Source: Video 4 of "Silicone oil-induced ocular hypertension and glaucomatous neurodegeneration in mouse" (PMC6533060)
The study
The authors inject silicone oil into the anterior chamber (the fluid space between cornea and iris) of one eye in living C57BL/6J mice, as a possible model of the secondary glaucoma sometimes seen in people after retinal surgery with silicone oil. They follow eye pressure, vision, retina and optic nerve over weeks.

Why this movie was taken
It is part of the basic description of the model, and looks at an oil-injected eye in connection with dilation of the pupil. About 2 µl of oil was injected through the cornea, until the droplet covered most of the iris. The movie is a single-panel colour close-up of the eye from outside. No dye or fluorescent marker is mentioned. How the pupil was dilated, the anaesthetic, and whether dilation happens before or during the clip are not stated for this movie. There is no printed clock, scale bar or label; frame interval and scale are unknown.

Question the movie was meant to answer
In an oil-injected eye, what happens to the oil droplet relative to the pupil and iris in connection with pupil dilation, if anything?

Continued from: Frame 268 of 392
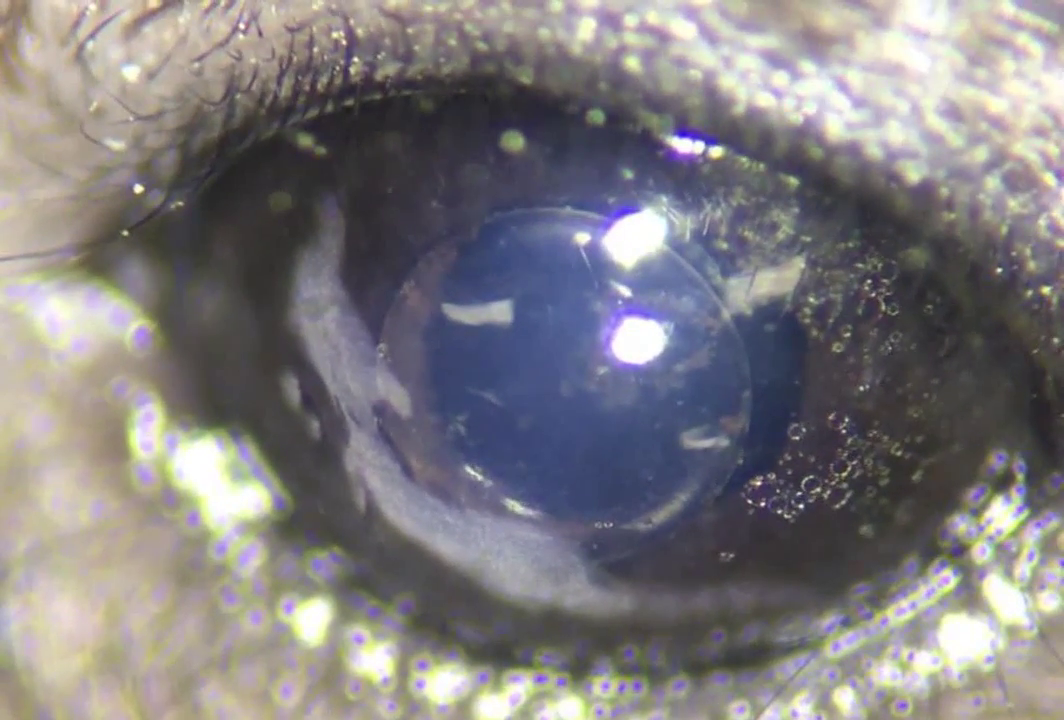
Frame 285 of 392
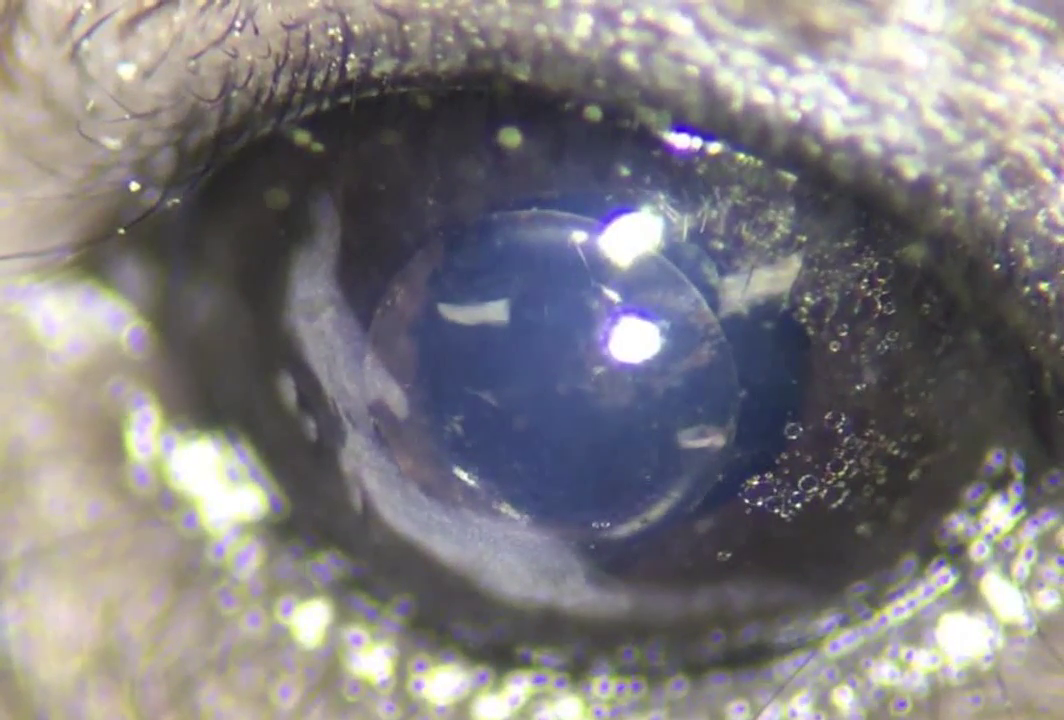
The oil keeps sliding off the pupil, opening a wider aqueous-filled gap on the side facing the small round bodies. Measured against those bodies, the droplet's trailing edge withdraws steadily while the iris margin there retreats about half as far, so most of the gap's growth, roughly a quarter, comes from oil movement rather than from iris retraction. A thin bluish border also seems to show above the droplet toward the upper lid, hinting that the uncovered zone is extending around its rim.

The droplet holds its width, so it is translating, not spreading or shrinking. Its leading edge now crosses onto the pale crescent, and the overlapped iris strip there stays about equally wide because the pupil margin retreats at nearly the same pace. The crescent neither moves nor deforms, which weakly favours corneal or limbal tissue over iris.

The widening gap should make renewed pupil block less likely, but whether aqueous flow, buoyancy or lost iris support drives the slide remains open.

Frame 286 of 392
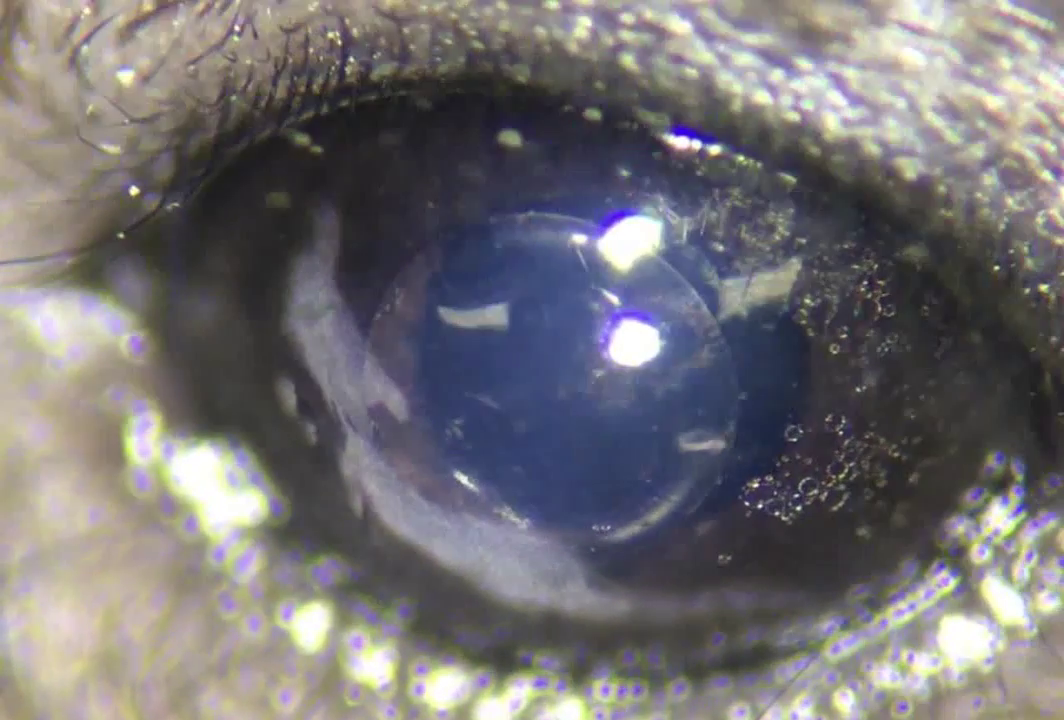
The pupil, iris and oil droplet did not measurably change in this single-frame step. The droplet keeps its width, its overlap with the pale crescent and pinkish tongue, and its distance from the small round bodies, so the aqueous-filled gap beside it neither widens nor closes. Lids and globe also hold almost still, and the slight darkening affects the whole view, so it does not indicate an iris response.

The lack of any jump fits a gradual slide, too slow to register from one frame to the next. Silicone oil is viscous and the iris muscle is smooth muscle, so slow movement is expected of both, but this step cannot separate aqueous flow, buoyancy and lost iris support as the driver. The thin border above the droplet toward the upper lid is still there, which modestly supports uncovered pupil on that side too, while oil still overlaps iris toward the crescent.

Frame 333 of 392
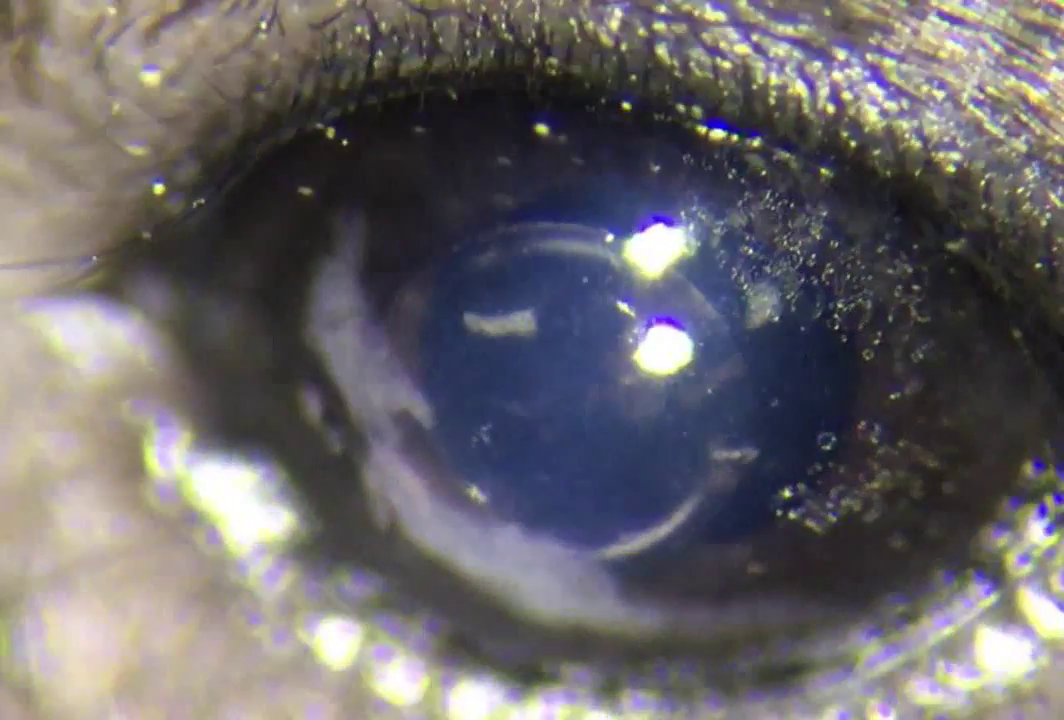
The pupil is still dilating around the displaced oil, and the uncovered aqueous zone now wraps much of the droplet's free side. The thin border toward the upper lid has broadened into a distinct dark band outside the rim, continuous with the gap beside the small round bodies and extending down toward the lower lid. This confirms the earlier hint that uncovering was spreading around the droplet.

The iris margin retreats on several sides: the brownish strip along the pale crescent thins until the pupil nearly touches the pinkish tongue, and the margin moves further beneath the small bodies. Measured against those bodies, the droplet's trailing edge withdraws further still, so the gap widens by more than half and the oil's slide supplies the larger share. The slide slows late in the interval. Softer focus hides the leading edge over the crescent, so any change in droplet width is uncertain.

With oil overlapping iris only toward the crescent, it can probably no longer seal the pupil, leaving aqueous a wide route forward. Flow and pressure remain unseen.

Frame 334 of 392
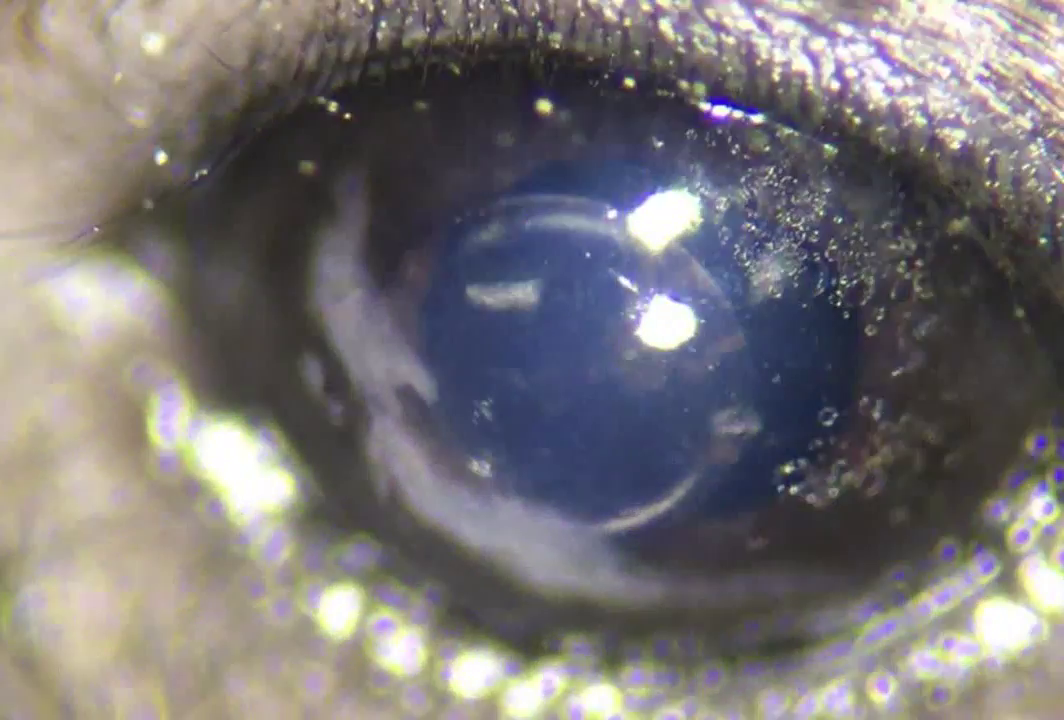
The pupil, iris and oil droplet did not measurably change in this single-frame step. Lids, fur and globe jump together by nearly the same amount, so this is again head or camera movement, not the eye turning in its socket or the oil sliding. The droplet's free edge keeps its distance from the small round bodies, and the pupil still almost touches the pinkish tongue.

Slightly sharper focus shows the uncovered zone still running from the upper lid, past the small bodies and toward the lower lid. Because the gap survives both the jolt and the refocusing, it is unlikely to be blur or a passing reflection, which supports a real opening beside the oil. The jolt also does not visibly make the droplet slosh back over the pupil, perhaps because silicone oil is viscous and surface tension keeps it in one piece. Its leading edge over the pale crescent remains too faint to judge, so its full width is still uncertain.

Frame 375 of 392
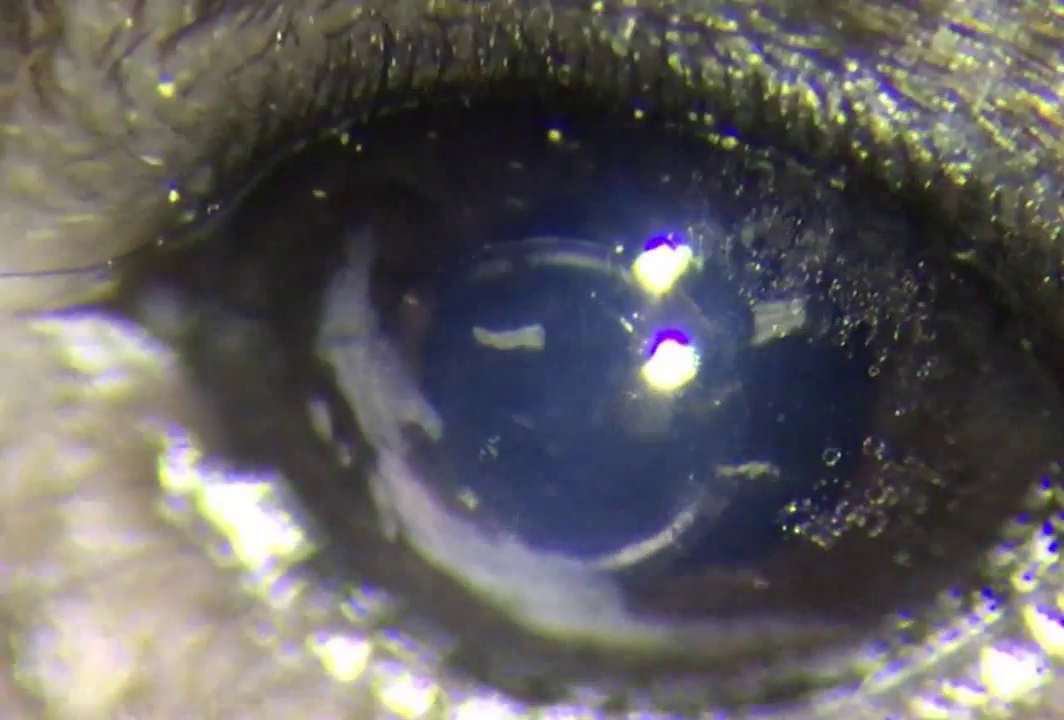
The pupil is still dilating, but only slowly, while the oil droplet has nearly stopped sliding. Measured against the small round bodies, the iris margin beneath them retreats a little further, whereas the droplet's free edge and its lower rim keep almost the same distance from them. The slight extra widening of the gap therefore comes mainly from the iris. The dilator is probably nearing the end of its shortening, and the droplet may have reached a resting place, held by the remaining iris or the narrowing chamber angle toward the crescent; neither support is visible.

On the crescent side, the pupil still almost touches the pinkish tongue, with a thin brownish strip of iris left toward the upper lid. The oil's leading edge remains too faint to trace.

The uncovered zone persists through several refocusings, and the oil does not return over it. A stable gap would give aqueous a lasting route past the oil for as long as the pupil stays wide, although flow and pressure remain unseen.

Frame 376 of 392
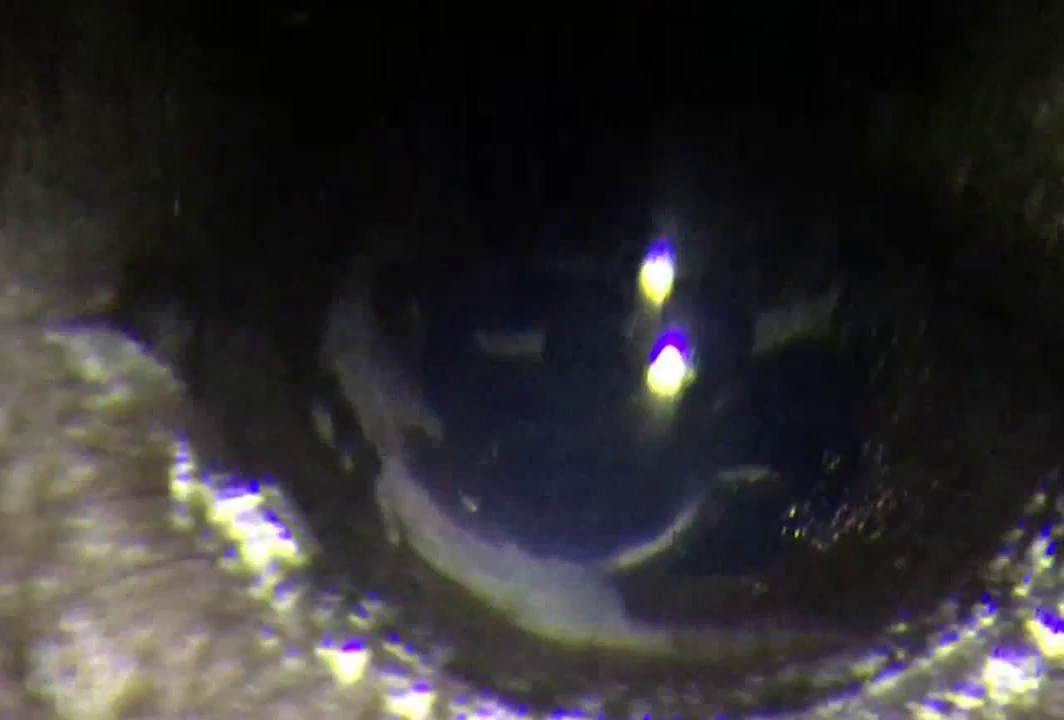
The pupil, iris and oil droplet show no measurable change in this single-frame step. The view darkens abruptly, most heavily over the upper lid and the eye beneath it, but this is not a blink: the corneal highlights remain over the droplet and no lid edge crosses them. Something probably shaded the lamp, since the upper highlight also narrows.

Where light still reaches the eye, the droplet's lower rim, the pinkish tongue, the pale crescent and the lower small round bodies all keep their places, so the oil has not slid back over the pupil on that side. The gap toward the upper lid and much of the iris margin beside the small bodies are now too dark to judge. Their disappearance does not mean the pupil has narrowed or the bodies have gone.

Dimmer light could in principle favour further dilation, but one frame is probably too short for the iris muscles to respond, and a drug-dilated iris might respond little.

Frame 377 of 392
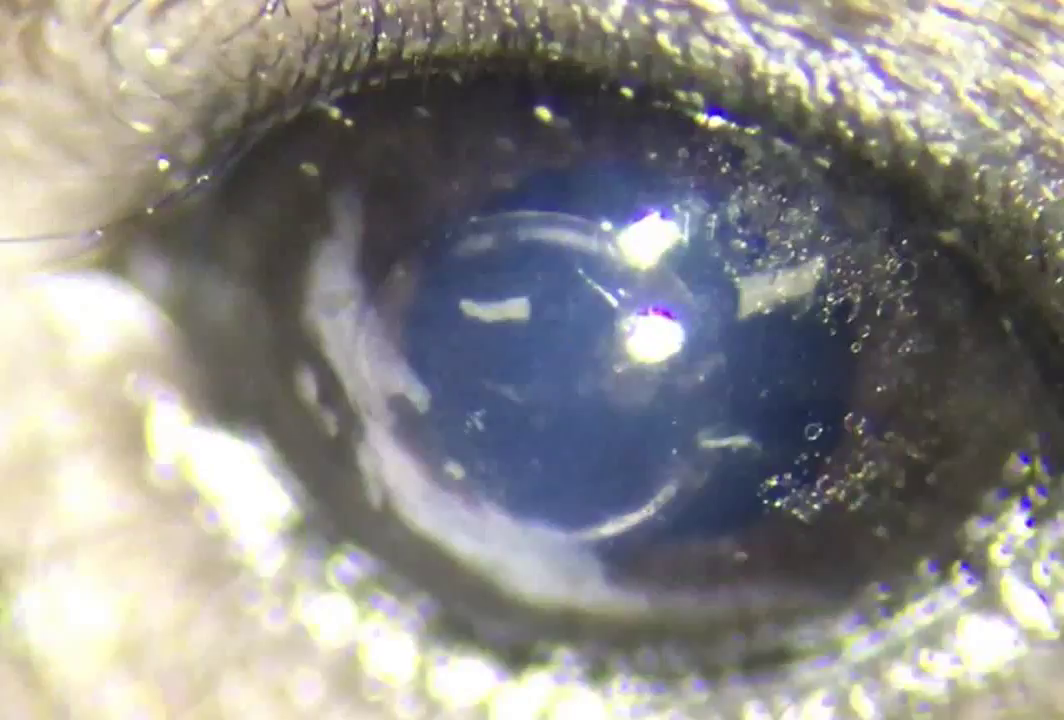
The pupil stays widely dilated and the oil droplet stays displaced, with no measurable change in this single-frame step. Light has returned and shows again what the shading hid: the uncovered zone still runs from the upper lid, past the small round bodies, toward the lower lid, outside the droplet's rim. The gap therefore survived the brief darkness, and the droplet did not slide back. Rim, pinkish tongue, pale crescent and lower bodies share one small shift, so the oil did not move over the iris.

The returning light has not visibly constricted the pupil, but one frame is probably too short to test the sphincter's light reflex.

The bodies now appear as sharp rings scattered across both the uncovered pupil and the brownish iris, straddling the iris margin. Bodies attached to the iris could not sit over the open pupil, which strengthens the case for a position on or near the cornea, perhaps as bubbles in a surface film, though oil beads behind the cornea remain possible.

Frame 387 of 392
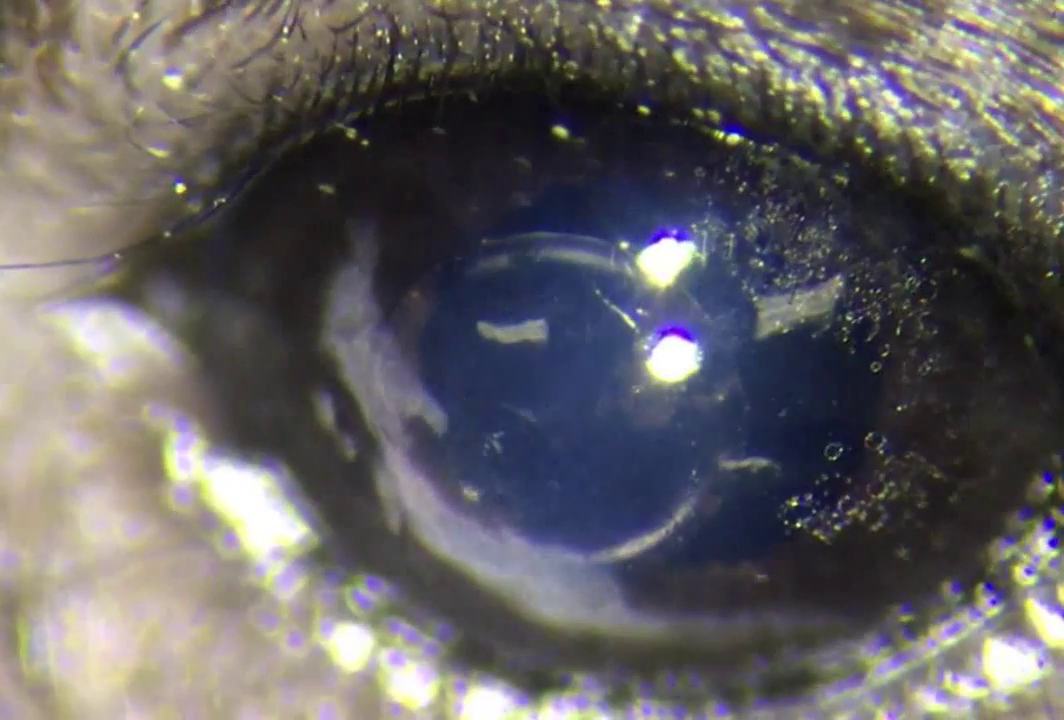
The pupil and oil droplet have reached an apparently stable arrangement, with the pupil wide and the oil displaced toward the pale crescent. The small drift is shared by lids, globe, droplet and pinkish tongue, so it is head or camera movement. Measured against the small round bodies, neither the iris margin nor the droplet's free edge moves detectably.

That free edge now shows as a faint curve between the slightly paler oil-covered pupil and the darker uncovered zone, probably because the oil's surface reflects and refracts light differently from aqueous. The gap remains open from the upper lid toward the lower lid, so aqueous should still have a route past the oil, although flow and pressure are unseen.

The pupil has not constricted in the ten frames since the lamp was unshaded. This fits a drug-suppressed light reflex, but only weakly, because the frame interval is unknown. The overall dimming looks like exposure, not an iris response.

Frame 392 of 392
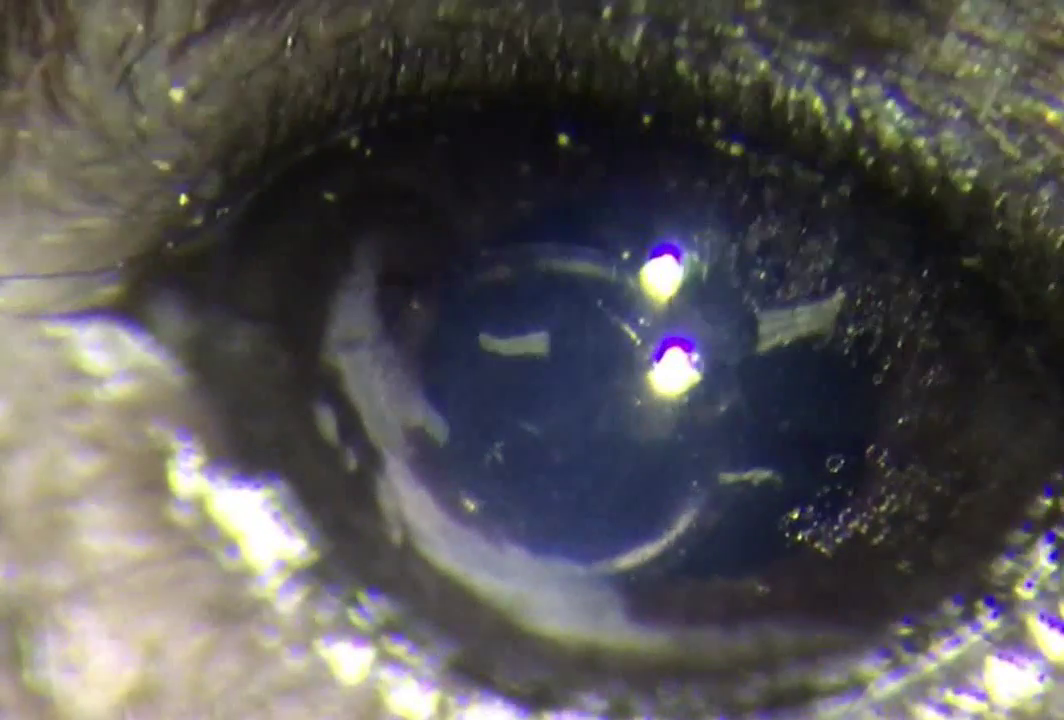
The pupil ends the movie widely dilated, with the oil droplet still displaced toward the pale crescent and no measurable change over these last five frames. The droplet's lower rim, the pinkish tongue and the small round bodies keep their spacing. The uncovered zone beside the droplet is still there toward the small bodies and the lower lid. The light falls unevenly as the lamp is shaded again, so the fading of the upper bodies and of the iris margin near them is not an iris response.

Across the movie, the oil first overlapped iris around the whole visible pupil margin. The iris then retracted past its edge, and the droplet slid aside without spreading to follow. That probably ended any seal and gave aqueous trapped behind the iris a route into the anterior chamber. Pressure relief is inferred, since neither flow nor pressure is visible. Because the pupil stays wide to the end, the movie cannot show whether the oil would block it again once it constricts.

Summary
Aqueous humour, secreted behind the iris, must pass through the pupil to reach its outflow at the iris-cornea angle. An immiscible oil droplet resting on the iris can plug that opening. The iris muscles set the pupil's size, and surface tension keeps the oil in one rounded piece.

The clip has no time scale, so times are frame numbers. The pupil dilates through most of the clip. It is already visible under the oil at frame 1, at about two fifths of the droplet's width, probably widens by frame 44, and has clearly widened by frame 98. By frame 121 it is nearly two thirds as wide as the droplet, still covered, with iris overlapped around it. By frame 170 it spans about four fifths. The droplet's outline narrows slightly, its near edge drawing back from about frame 160, and a sliver of uncovered pupil appears beside the small round bodies at about frame 210. By frame 268 the gap is unmistakable. The droplet meanwhile slides toward the pale crescent, and by frame 333 the uncovered zone wraps much of its free side. The slide slows from about frame 320 and dilation from about frame 345; the pupil is still wide, with the oil displaced, at frame 392.

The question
The movie answers the geometric part clearly. As the pupil dilates, it outgrows the oil droplet, which does not spread to follow and shifts aside, so the oil no longer covers the whole pupil. Frame 119 shows oil overlapping iris around the visible pupil, frame 268 shows the first unmistakable gap, and frames 334 and 392 show it wide and persistent. Dilation happens during the clip.

The functional part is only inferred here. An open gap should reconnect the chambers and relieve pupil block, but flow and pressure are invisible. A later study of this model describes the same reconnection once the pupil exceeds the droplet, and finds pressure lower with more frequent dilation (PMC8079709). That study needed about 10 minutes of tropicamide drops for full dilation, so this clip may be speeded up. The trigger for dilation is not shown, there is no undilated comparison within the clip, and the pupil never constricts again to test whether block returns.

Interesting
1. The droplet slides toward the crescent as iris support withdraws. Its edge starts to draw back before any gap is visible, so aqueous rushing through is unlikely to have started the movement, though it could add to it later; loss of support or buoyancy fits better. The shift is fairly certain, its cause unknown. Repeating dilation in different head positions, with fluorescein-labelled aqueous and optical coherence tomography (OCT), would separate these.

2. A pale crescent, with a pinkish tongue and dark slit, stays undeformed while the iris retracts. Pale arcs also edge the cornea in the paper's other oil-injected eyes, which favours limbal tissue; corneal opacity, perhaps at the injection wound, or iris adhesion to the cornea could explain the tongue. Its stability is clear, its identity a guess. OCT, histology and comparison with the uninjected eye would identify it.

3. The small round bodies keep their pattern while the iris margin moves beneath them, so they are probably on or near the cornea. They could be surface bubbles or emulsified oil, which might reach the outflow tissue. I am moderately sure of the position, not the composition. Rinsing the surface, then OCT or dyed oil, would tell.

